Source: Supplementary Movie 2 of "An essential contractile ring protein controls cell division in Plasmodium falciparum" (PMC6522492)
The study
The authors study PfCINCH, a Plasmodium protein of previously unknown function, in blood-stage parasites growing inside human red blood cells. In the PfCINCH-smV5-Tet line, translation of PfCINCH is repressed when anhydrotetracycline (ATc) is removed.

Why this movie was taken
To watch late-stage parasites (schizonts) grown without ATc, [-]ATc, around the time of egress, the release of daughter parasites (merozoites) from the red blood cell. Purified schizonts were held in compound 1 (C1), a reversible inhibitor of the parasite kinase PKG that arrests them before egress. Left panel: [-]ATc, washed with medium still containing C1. Right panel: [-]ATc, washed with C1-free medium. Transmitted light (DIC), no fluorescent marker. The two panels were recorded separately, each at 1 frame per second for 15 min, starting 10 min after the wash. The small counter at top left starts at 0 and appears to count frames (about seconds). Scale bars 50 µm. The matching [+]ATc parasites are in another movie.

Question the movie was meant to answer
What do the [-]ATc schizonts do over these 15 min with C1 kept on or washed out, and what do any released cells look like?

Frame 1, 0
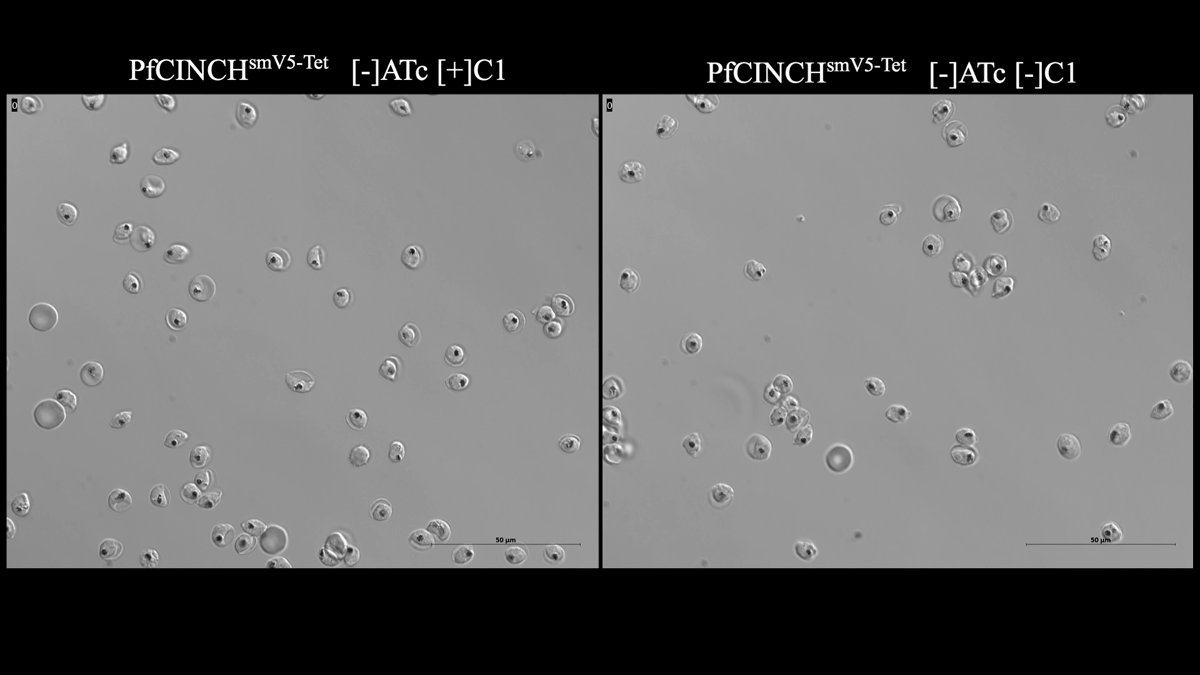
Each infected red cell holds a late-stage parasite inside two membranes, the parasitophorous vacuole membrane and the host plasma membrane. The parasite has digested haemoglobin and packed the haem into haemozoin, the compact dark crystal seen in almost every cell. The remaining host cytosol forms a smooth crescent beside it, while a few smooth discs without pigment are uninfected red cells.

Normally, a schizont completes many rounds of nuclear division and then segments. A contractile ring, the basal complex, moves down each budding daughter and pinches it off from the residual body around the haemozoin. Other work places PfCINCH in this ring. PKG then triggers discharge of the protease SUB1, after which the vacuole and then the red cell rupture, and merozoites scatter within seconds to minutes.

Compound 1 blocks PKG, so washing it out asks whether PfCINCH-depleted schizonts can still egress, and whether separate merozoites emerge.

Ten minutes after the wash, parasites in both panels are still largely enclosed, with no obvious bursts of merozoites. The C1-free cells may already be signalling through PKG, but nothing here shows it. Separate merozoites are not clearly resolved inside the cells, although DIC at this scale cannot establish whether segmentation has failed.

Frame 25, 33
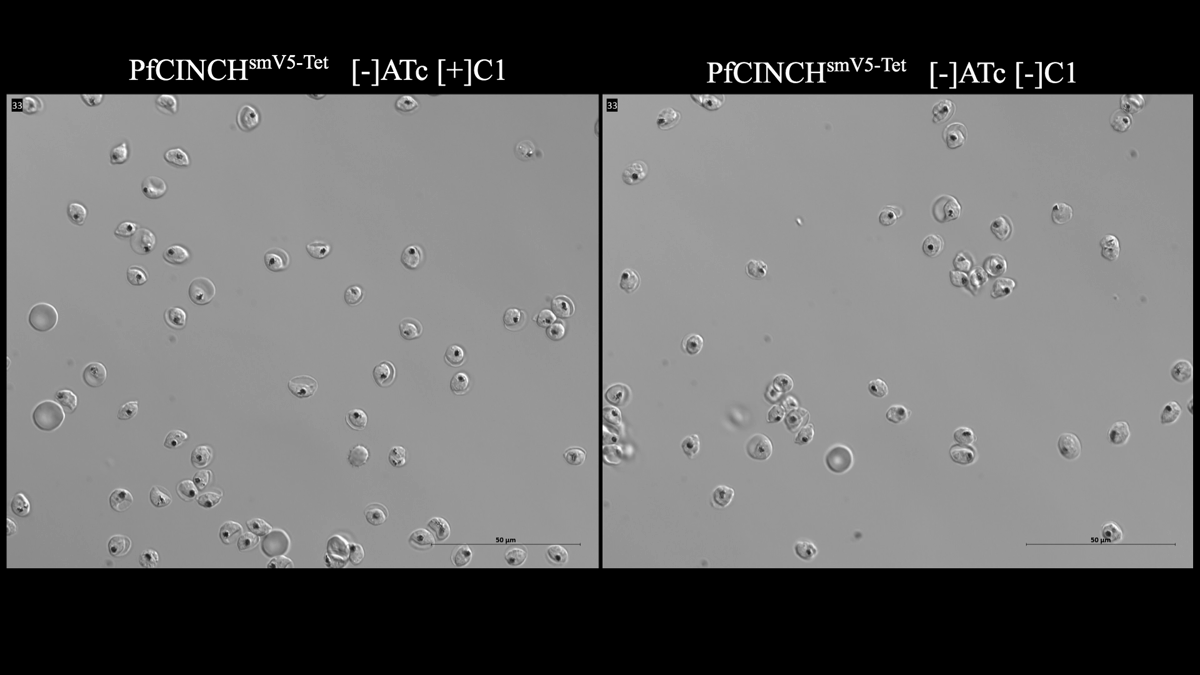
No schizont egresses in this half-minute, with or without C1. Parasites in both panels keep their pigment and enclosing outlines, and the cells only drift or tip in the medium, which carries the haemozoin and host crescent into new orientations. The same motion occurs with PKG still inhibited, so it does not report egress signalling.

The lack of rupture in the C1-free cells, now about 10.5 min after the wash, does not yet mean a block. Once C1 leaves, PKG must raise calcium and discharge SUB1, which then has to process its targets in the vacuole. In other work this typically takes many minutes, so some cells may be partway through without any outward sign.

To refine the earlier note, at least one C1-free schizont shows rounded lobes around its haemozoin, already present at the start. These probably reflect budding daughters, but lobes can form while their bases remain joined, so they do not show that the daughters have separated.

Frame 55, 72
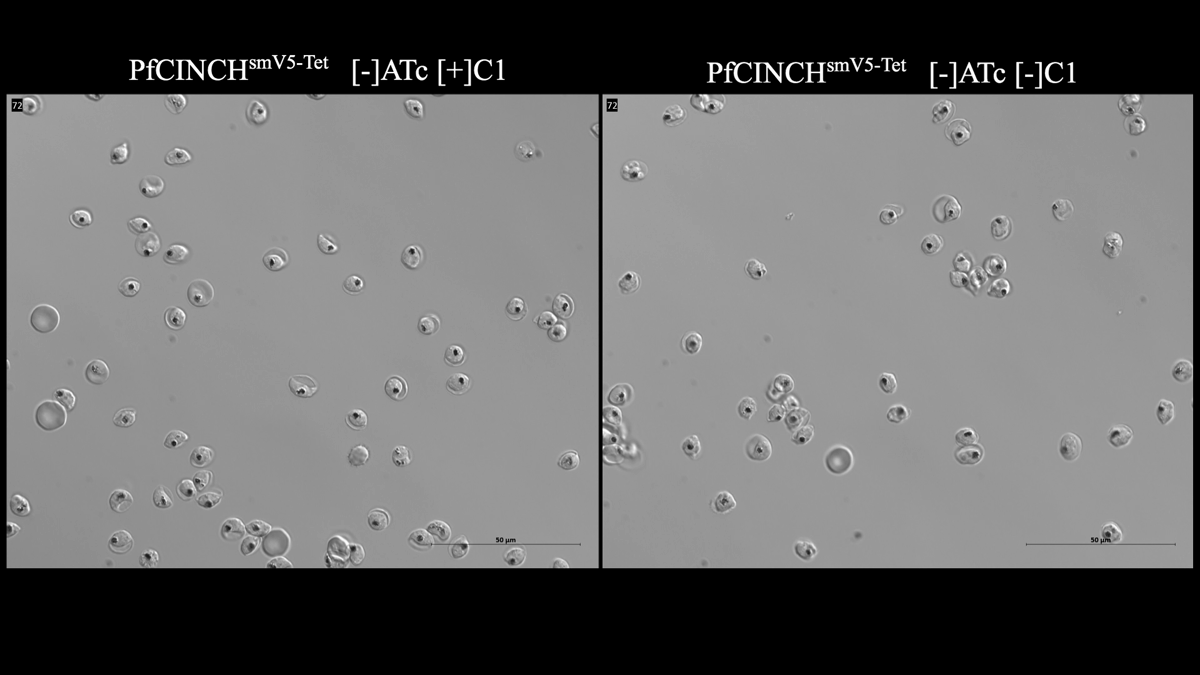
The schizonts remain intact with or without C1, about 11 min after the wash. No vacuole visibly swells, no red cell ruptures and no merozoites appear. An infected cell that had been floating beside a C1-free cluster settles onto the imaging plane and comes into focus with its pigment and outline intact, so it is an arrival rather than a release.

In the C1-treated cells, tipping changes which side of the parasite and host crescent is seen, but the parasite stays enclosed. That fits continued PKG inhibition. One small cell there has a scalloped, spiky rim, already present at clock 33 and unchanged since. It is probably a crenated red cell, and the bumps should not be read as emerging merozoites.

The quiet C1-free cells could still be moving through the SUB1 steps, could be too immature to respond, or could be impaired. This interval cannot separate these, and it says nothing yet about what PfCINCH loss does to daughter separation.

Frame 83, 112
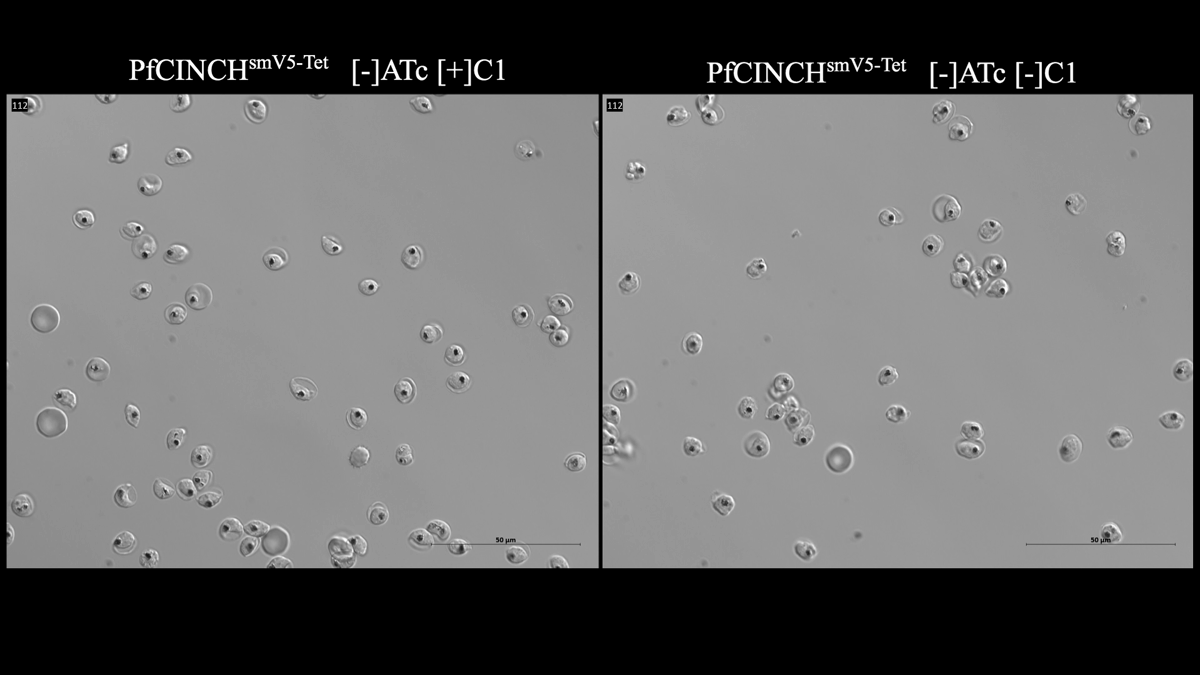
The first C1-free schizont egresses, about 11.8 min after the wash. It is the lobed cell noted at clock 33. It first becomes rounder, with its lobes spread around the haemozoin by clock 92–99. By clock 112 the smooth host outline is gone, leaving a smaller, bare clump of lobes still holding the pigment. The rounding probably reflects vacuole breakdown or host-cell changes just before rupture, though some rotation could contribute. Losing the enclosing membrane within about 13 s fits the abrupt red-cell rupture that follows SUB1 activity.

So at least one PfCINCH-depleted parasite can complete the membrane-rupture steps. What does not happen is scattering: no free merozoites surround the clump. Daughters still joined at their bases would behave this way, as expected if the basal complex failed to pinch them off, but seconds after rupture, slow dispersal remains possible.

The other C1-free cells and all the C1-treated ones stay enclosed, consistent with egress needing PKG.

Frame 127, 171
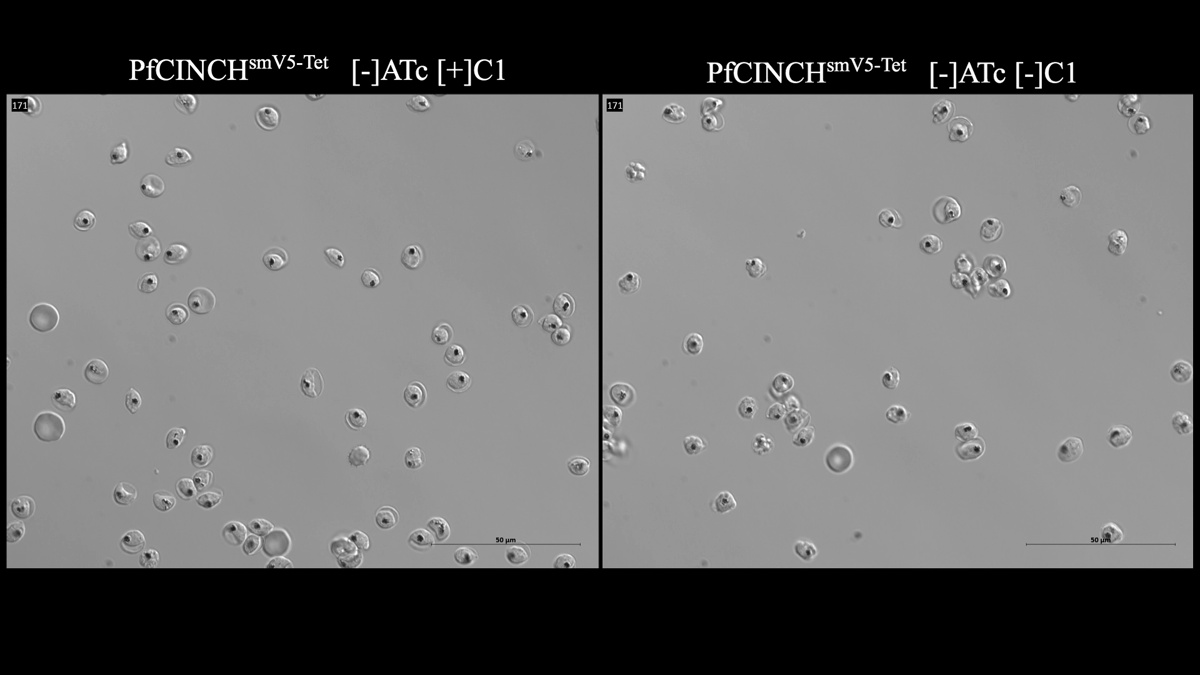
A second C1-free schizont egresses, about 12.5 min after the wash, and it also releases a cluster instead of scattered merozoites. This cell, lying beside the uninfected red cell, is broad and smooth until clock 138 and rounds up at clock 145. By clock 151 it has contracted to a small sphere with lobes showing through a thin rim, and by clock 158 the lobes stand out as a knobbly rosette around the haemozoin. Rounding followed by collapse within about 13 s fits the sequence known from other work, in which the vacuole rounds up before it and the red cell membrane rupture (PMC11731718).

The first egressed clump opens into a looser rosette by about clock 132, as if its lobes spread once unconfined, yet they stay gathered around the pigment through clock 171. A minute without dispersal makes slow scattering less likely. The lobes are probably still joined at their bases to the residual body, as expected if the basal complex failed to close. A faint ring still surrounds both clumps, however, so trapping by leftover membrane, or adhesion, could also hold them.

The C1-treated parasites only tip and drift. A tiny particle appears near one cluster there, but no neighbouring cell ruptures, so it is not evidence of egress.

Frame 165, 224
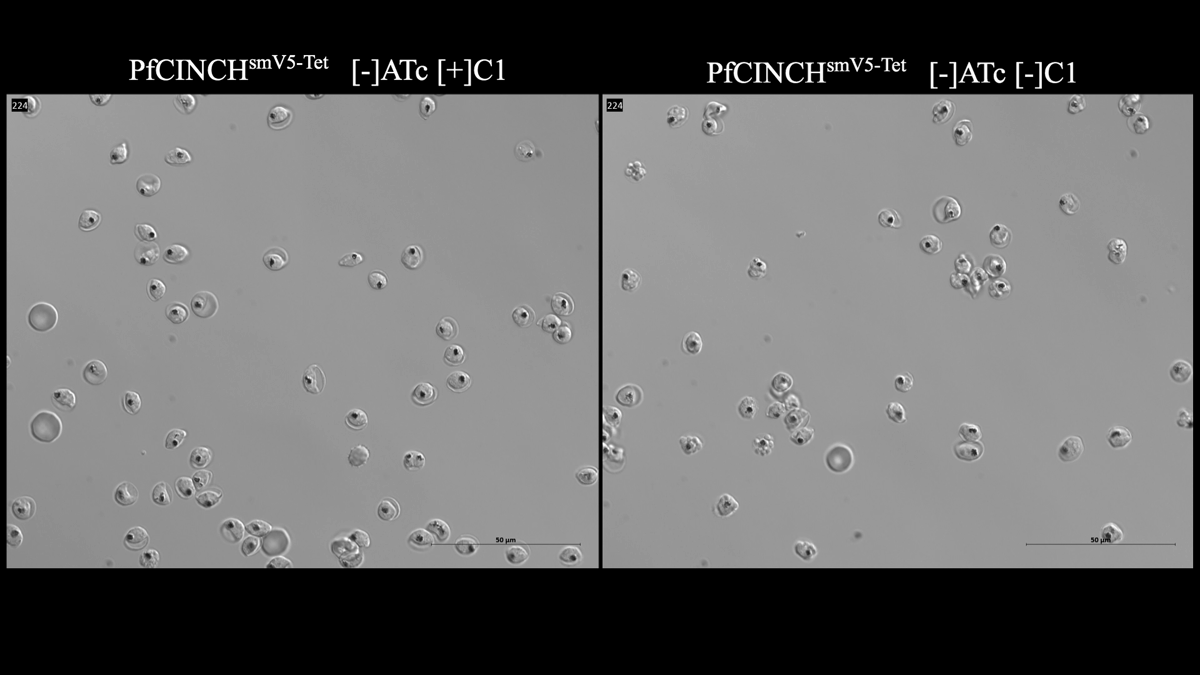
Two more PfCINCH-depleted schizonts egress without C1, bringing the total to four about 13.7 min after the wash. At the field edge far beyond the uninfected red cell, a parasite becomes scalloped and loses its host outline between about clock 171 and 184, leaving a lobed clump around its pigment. Close to the second rosette, another schizont still has a pointed host tail at clock 197. The tail is gone by about clock 204, and blunt lobes ring the haemozoin by clock 211. Neither sheds visible merozoites.

The first clump, alone near the field edge, has now been free of its host cell for nearly two minutes and the second for about 66 s, and both stay together as rosettes. This persistence makes a delay in dispersal less likely and favours a lasting attachment, probably daughters still joined to the residual body because the basal complex did not close. DIC cannot resolve those bases, so adhesion or retained membrane remains possible.

The C1-treated parasites stay enclosed, as expected with PKG blocked. One host cell beside the crenated cell turns to show two separate pigment masses, so it probably carries two parasites. Its changed appearance comes from rotation, not egress.

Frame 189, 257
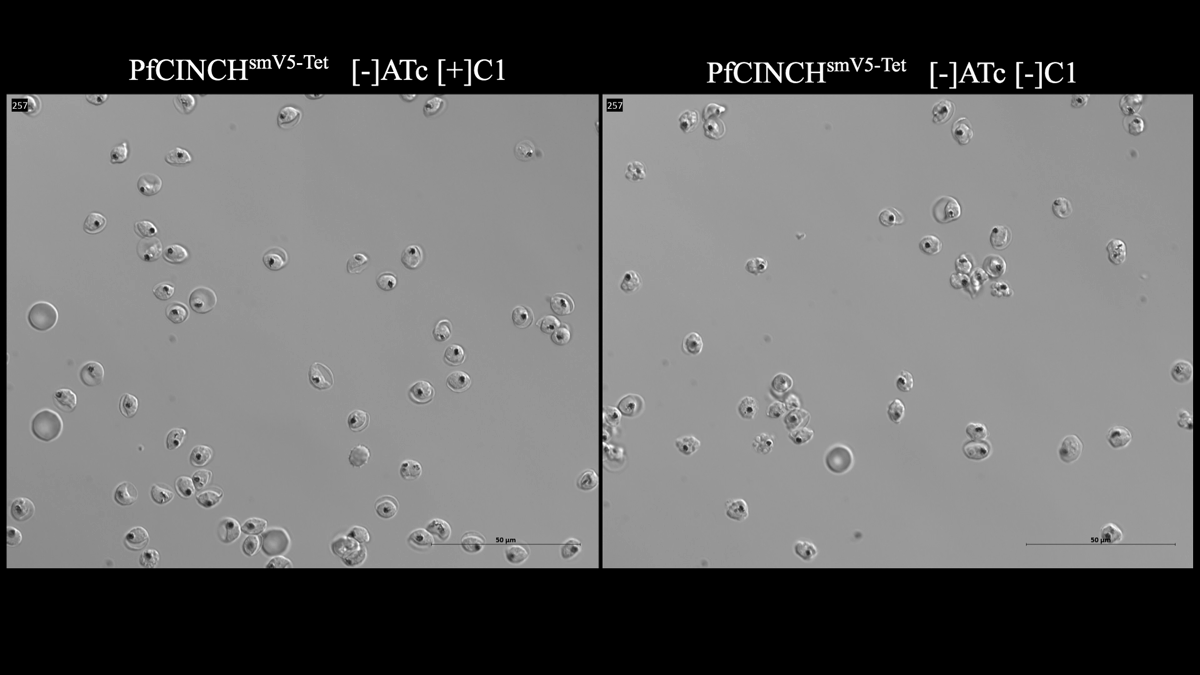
A fifth C1-free schizont egresses, about 13.9 min after the wash, again without scattering merozoites. This cell, at the outer edge of the upper cluster, is rounded at clock 224, with lobes already showing inside a smooth host rim. Between about clock 231 and 237 the rim is lost and it becomes a knobbly clump with its haemozoin retained, which it remains through clock 257. Rounding with lobes visible inside, then abrupt loss of the rim, is the same sequence as in the second egress.

The first two rosettes still hold together around their pigment, about 2.4 and 1.7 min after rupture, and the two clumps released since also stay whole. The repeated outcome suggests that these PfCINCH-depleted parasites can open their host cell but do not disperse, as expected if the daughters stay joined at the residual body. Adhesion or leftover membrane is still not excluded, because a faint ring is still visible around the first clumps.

The C1-treated parasites stay enclosed. One narrow cell there rolls from nearly edge-on to a broader view, with its pigment still inside, so its change in shape is not egress.

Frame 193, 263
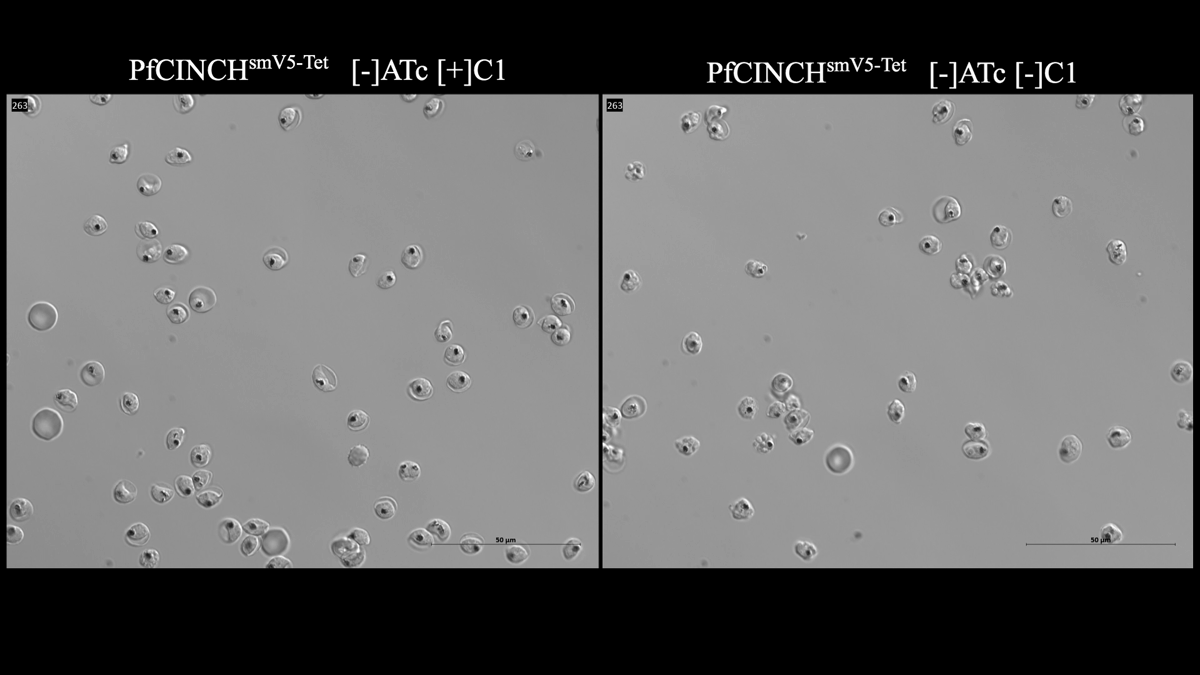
The C1-treated schizonts remain arrested, and no further egress is certain in the C1-free cells over these 6 s, about 14.4 min after the wash. With PKG blocked, the parasites only tip and drift. One small infected cell turns so that its host crescent is largely hidden while its haemozoin stays in place, and its neighbours keep both crescent and pigment. The crescent is uncollapsed host cytosol beside an intact vacuole, so its persistence in those neighbours argues against hidden rupture there.

Among the C1-free cells, the egressed parasites still hold together as rosettes around their pigment, with no merozoites shed, which adds a little to the case for lasting attachment. An isolated schizont below the two rosettes near the uninfected red cell looks more lobed at its rim. It may be starting to rupture, but it has also shifted, so I would not count it yet.

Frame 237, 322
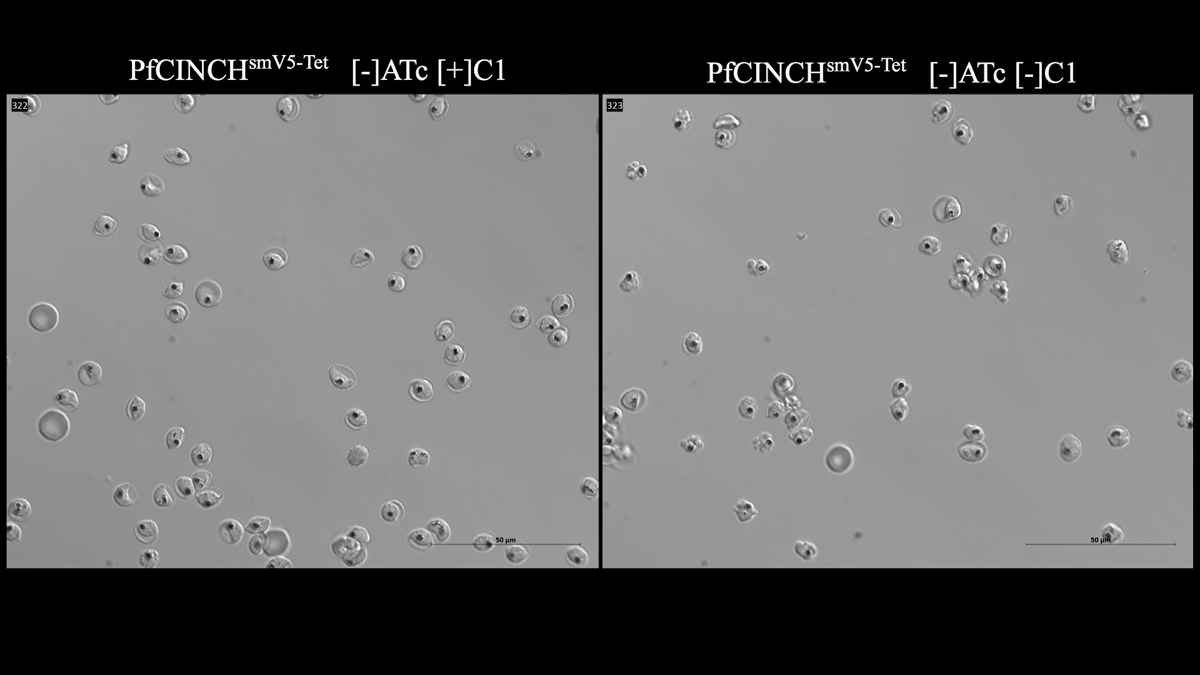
Two more PfCINCH-depleted schizonts, both inside clusters, rupture their host cells without C1 by about 15.4 min after the wash, and still no spray of merozoites appears. In the middle of the upper cluster, a parasite turns into a small knobbly clump around its haemozoin between about clock 276 and 290. In the cluster next to the uninfected red cell, another does so at about clock 296–309. Neighbours partly hide both host outlines, so these are probable. Staggered timing is expected if schizonts differ in maturity and each needs its own time to complete PKG and SUB1 signalling.

The isolated schizont left uncounted at clock 263 tips and keeps an irregular, pointed outline, but a continuous rim still encloses its lobes, so it has not egressed.

The first rosette has now held together for about 3.5 min and the second for 2.7 min. That further favours joined daughters over slow dispersal, without excluding adhesion.

One C1-free cell near the top becomes cap-shaped over its neighbour by clock 283. It may simply have tipped edge-on, so I would not count it as egress.

The C1-treated parasites roll and drift, but keep their pigment and host outlines, so the PKG block holds.

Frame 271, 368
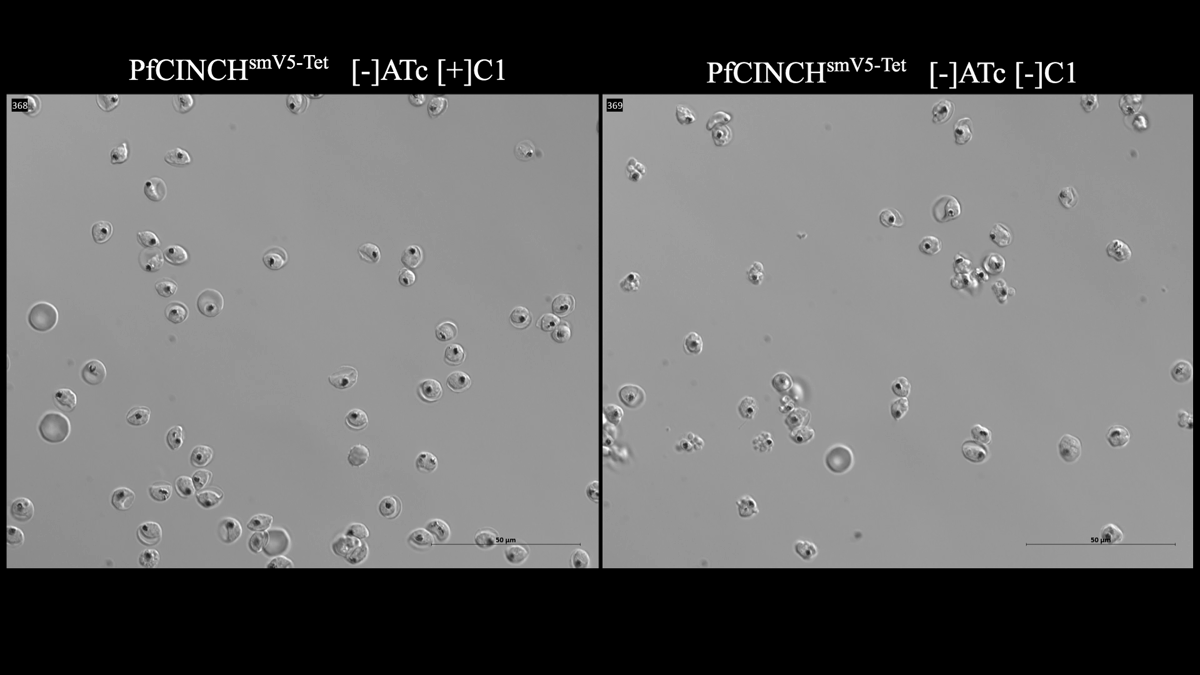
A lone PfCINCH-depleted schizont near the first rosette loses its smooth host rim between about clock 355 and 362, about 16 min after the wash. It remains a compact lobed mass around its haemozoin, so this is another egress without dispersal.

A released clump now begins to come apart. The rosette that opened around clock 204–211, close to the second one, spreads its lobes by clock 362. By clock 368 a rounded body has moved to the other side of the pigment from the rest. Some links between daughters therefore give way, or some daughters had already been severed, although most lobes stay together.

In the cluster next to the uninfected red cell, one parasite brightens by clock 355 and leaves the focal plane by clock 362, while a blurred body appears beside the uppermost neighbour. The already released clump next to it opens at the same moment and may have pushed it, so lifting of a still intact cell is at least as likely as rupture.

The first rosette only turns, and it and the second are still whole over 4 and 3.4 min after rupture. That fits a lasting connection at the daughters' bases, though DIC cannot show it. The C1-treated parasites only drift and roll, still enclosed with their pigment, so the PKG block continues to hold.

